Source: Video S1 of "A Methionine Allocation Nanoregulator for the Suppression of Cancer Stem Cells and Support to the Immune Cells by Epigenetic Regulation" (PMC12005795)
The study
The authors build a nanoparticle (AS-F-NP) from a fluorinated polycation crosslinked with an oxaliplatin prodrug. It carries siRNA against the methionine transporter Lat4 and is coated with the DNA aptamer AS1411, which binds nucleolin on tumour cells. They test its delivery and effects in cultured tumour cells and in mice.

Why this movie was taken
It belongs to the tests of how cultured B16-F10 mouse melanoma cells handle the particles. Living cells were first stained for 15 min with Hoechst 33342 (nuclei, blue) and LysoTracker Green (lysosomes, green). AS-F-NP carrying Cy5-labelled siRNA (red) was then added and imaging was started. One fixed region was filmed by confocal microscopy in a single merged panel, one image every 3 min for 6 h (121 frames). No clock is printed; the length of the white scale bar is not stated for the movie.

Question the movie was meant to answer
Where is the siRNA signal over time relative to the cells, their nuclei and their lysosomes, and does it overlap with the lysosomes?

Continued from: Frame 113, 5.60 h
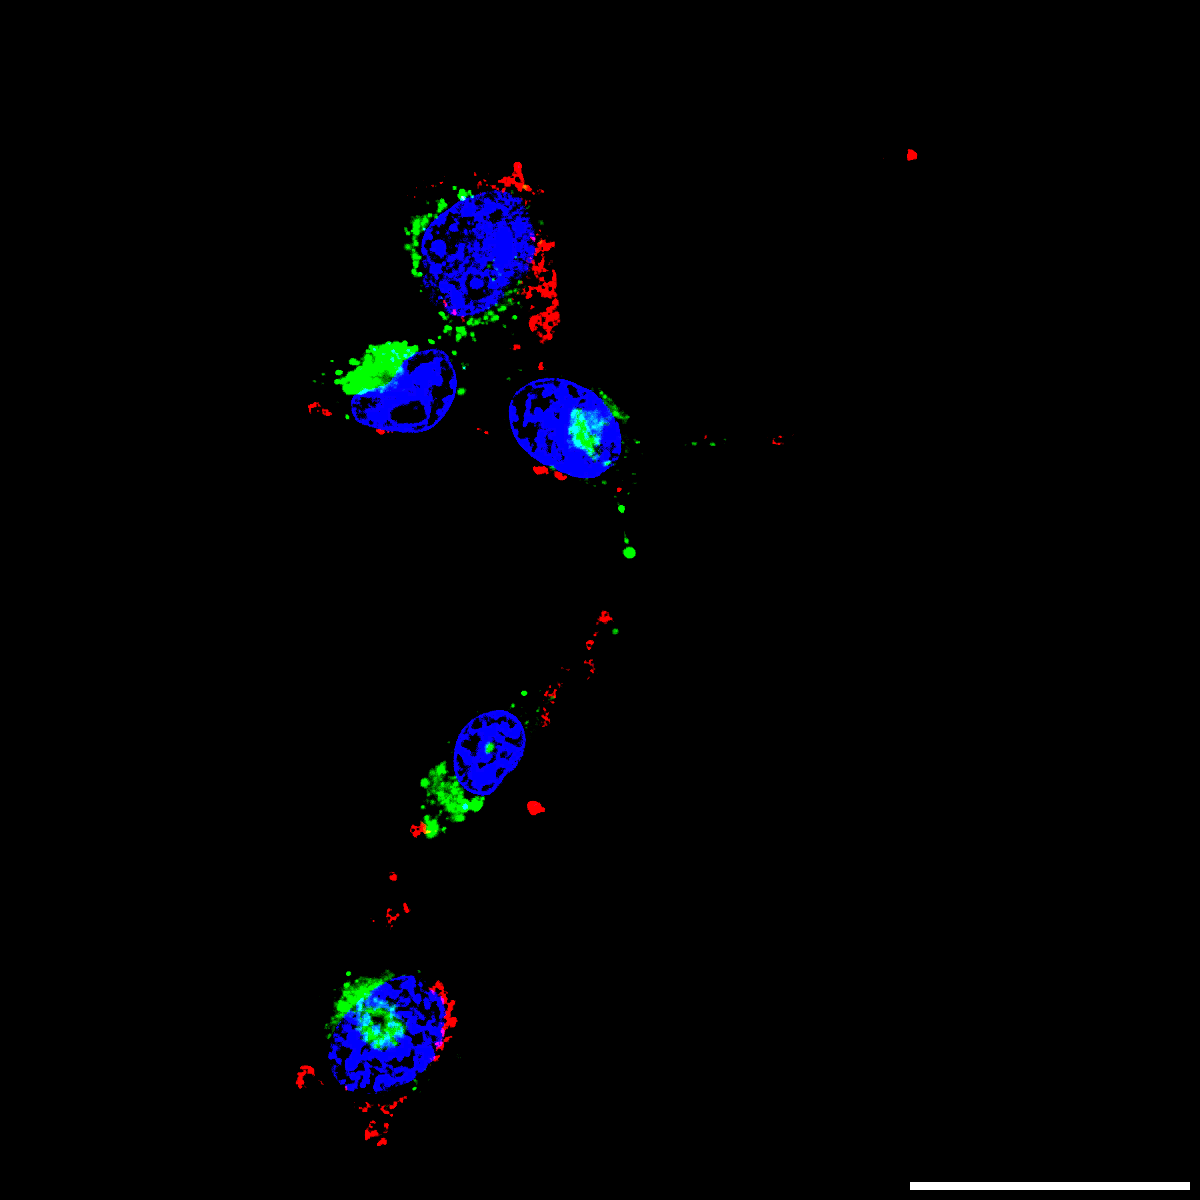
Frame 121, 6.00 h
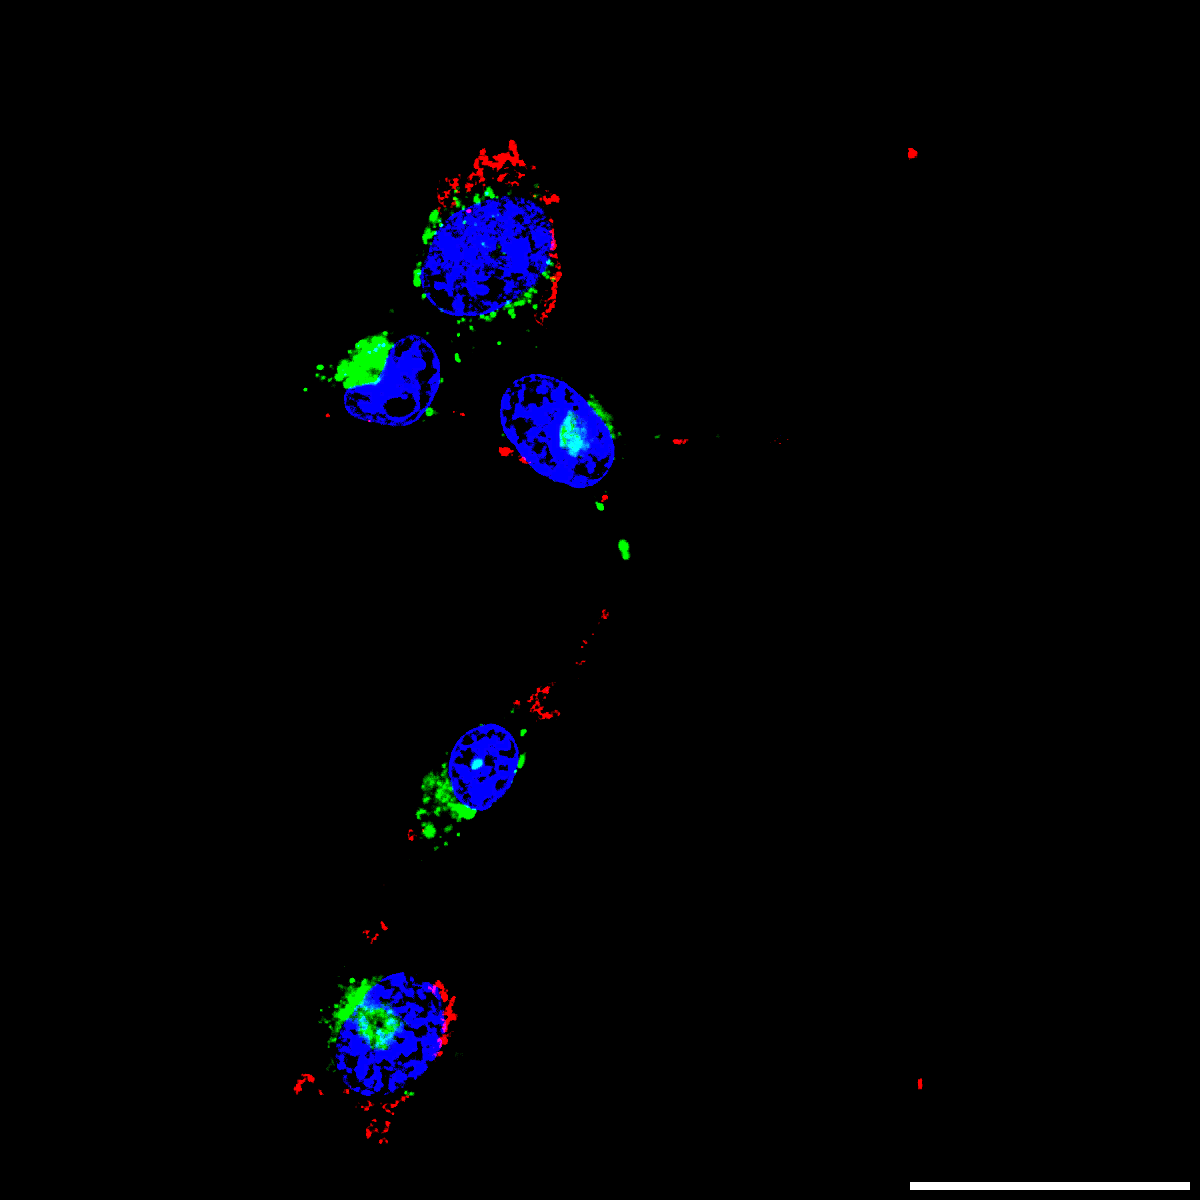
Cells end the six hours with most of their Cy5 signal gone: every cell has lost roughly 70% or more of its Cy5-positive area since the peak near 3.2 h, and what remains is still mainly peripheral. The uppermost cell shifts its Cy5 from the lower right flank into a broad cap over the top, while acidic vesicles spread around the nucleus. Overlap at its upper left flares at about 5.8 h and is nearly gone by 6.0 h, so contact again fails to become lasting retention.

The spindle-shaped cell appears to capture the nearby Cy5 aggregate, which travels along its flank by 5.75 h and then joins the clump at the base of its upper process. Its nucleus now drifts back from that process.

Along the right middle cell's presumed extension, a second acidic body appears beside the largest by 5.8 h and the two become one elongated body, probably by docking or fusion.

Cluster cores and nuclear interiors remain largely Cy5-free. Neither the low overlap nor the fading label shows endosomal escape: many particles may never have entered lysosomes, and shedding, degradation or bleaching could remove signal. No diffuse cytosolic Cy5 is visible, though dilute siRNA could be hidden below the display's black level.

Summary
Melanoma cells must bind these particles, internalise them and release siRNA into the cytosol before it can silence Lat4. This movie mostly shows binding and handling at the cell periphery. During the first hour, cells gathered Cy5 into growing clumps along margins and processes while open substrate stayed nearly bare. Over the first 2.4 h, Cy5 and outlying acidic vesicles both drew nearer the nuclei in several cells, so retracting margins may carry label inward as well as endocytosis. In the same period the right middle and lowermost nuclei enlarged in outline by about half or more and their notches narrowed, while the uppermost and spindle-shaped cells' nuclei did not enlarge. The uppermost cell showed its widest overlap at about 2.95–3.25 h. At 3.1–3.55 h, one doubly labelled vesicle moved down the spindle-shaped cell's process, consistent with retrograde transport of cargo. Perinuclear acidic clusters stayed largely Cy5-free. Cy5-positive area peaked near 3.2 h and then fell by about three-quarters by 6.0 h, in every cell, while LysoTracker-positive area held steady from about 3.2 h. Shedding, degradation, dispersal or bleaching could contribute; loss of focus alone is unlikely. All five cells remained in interphase and kept their acidic compartments to 6.0 h.

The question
The movie answers this partly. Cy5-siRNA lies mainly at cell margins and processes, outside the main acidic clusters, from 0.00 to 6.00 h. Only about 1–6% of it overlaps LysoTracker at any time, no more than crowding alone would give, and the share is lowest near the end. The clearest individual case is the spindle-shaped cell's vesicle at about 3.4–3.5 h, which Cy5 fills almost completely. Nuclear interiors appear Cy5-free; signal at nuclear edges probably lies above or below. The movie does not establish entry followed by endosomal escape, because surface-bound particles cannot be told from those in non-acidic endosomes, and no diffuse cytosolic Cy5 appears. That absence is weak evidence: the display is clipped to black, whereas in other work knockdown needed only hundreds to thousands of cytosolic siRNA molecules (PMC9968291), and only a small fraction of the RNA left lipid-nanoparticle-damaged endosomes (PMC12217163). Five cells in one plane cannot settle it.

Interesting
First, capture differs between cells. The uppermost cell, with few acidic vesicles early on, holds the most Cy5, while the left middle cell is nearly bare by 6.00 h. Surface nucleolin, membrane area or clearance could differ. The difference is clear here, its cause a guess; nucleolin staining, a control aptamer and many more cells would test it.

Second, the left middle cell travels with its acidic cluster ahead of its nucleus, and the cluster later sits in a nuclear concavity (4.30 h). Dynein carries lysosomes toward the centrosome in other cells (PMC9452499), so the cluster may mark centrosome position and polarity. I am confident of the arrangement in this one cell only; centrosome labelling and microtubule disruption would test the link.

Third, LysoTracker patches over two nuclei behave differently. In the lowermost cell the patch fills a gap where Hoechst falls to about half its surroundings from 3.55 h, so lysosomes probably press deep into the nucleus. In the right middle cell Hoechst is mostly undiminished beneath the patch, except around 5.3 h, so those lysosomes may lie over a shallower dent. I am fairly sure they are not inside the nucleus; z-stacks with LAMP1 and lamin labels would decide.

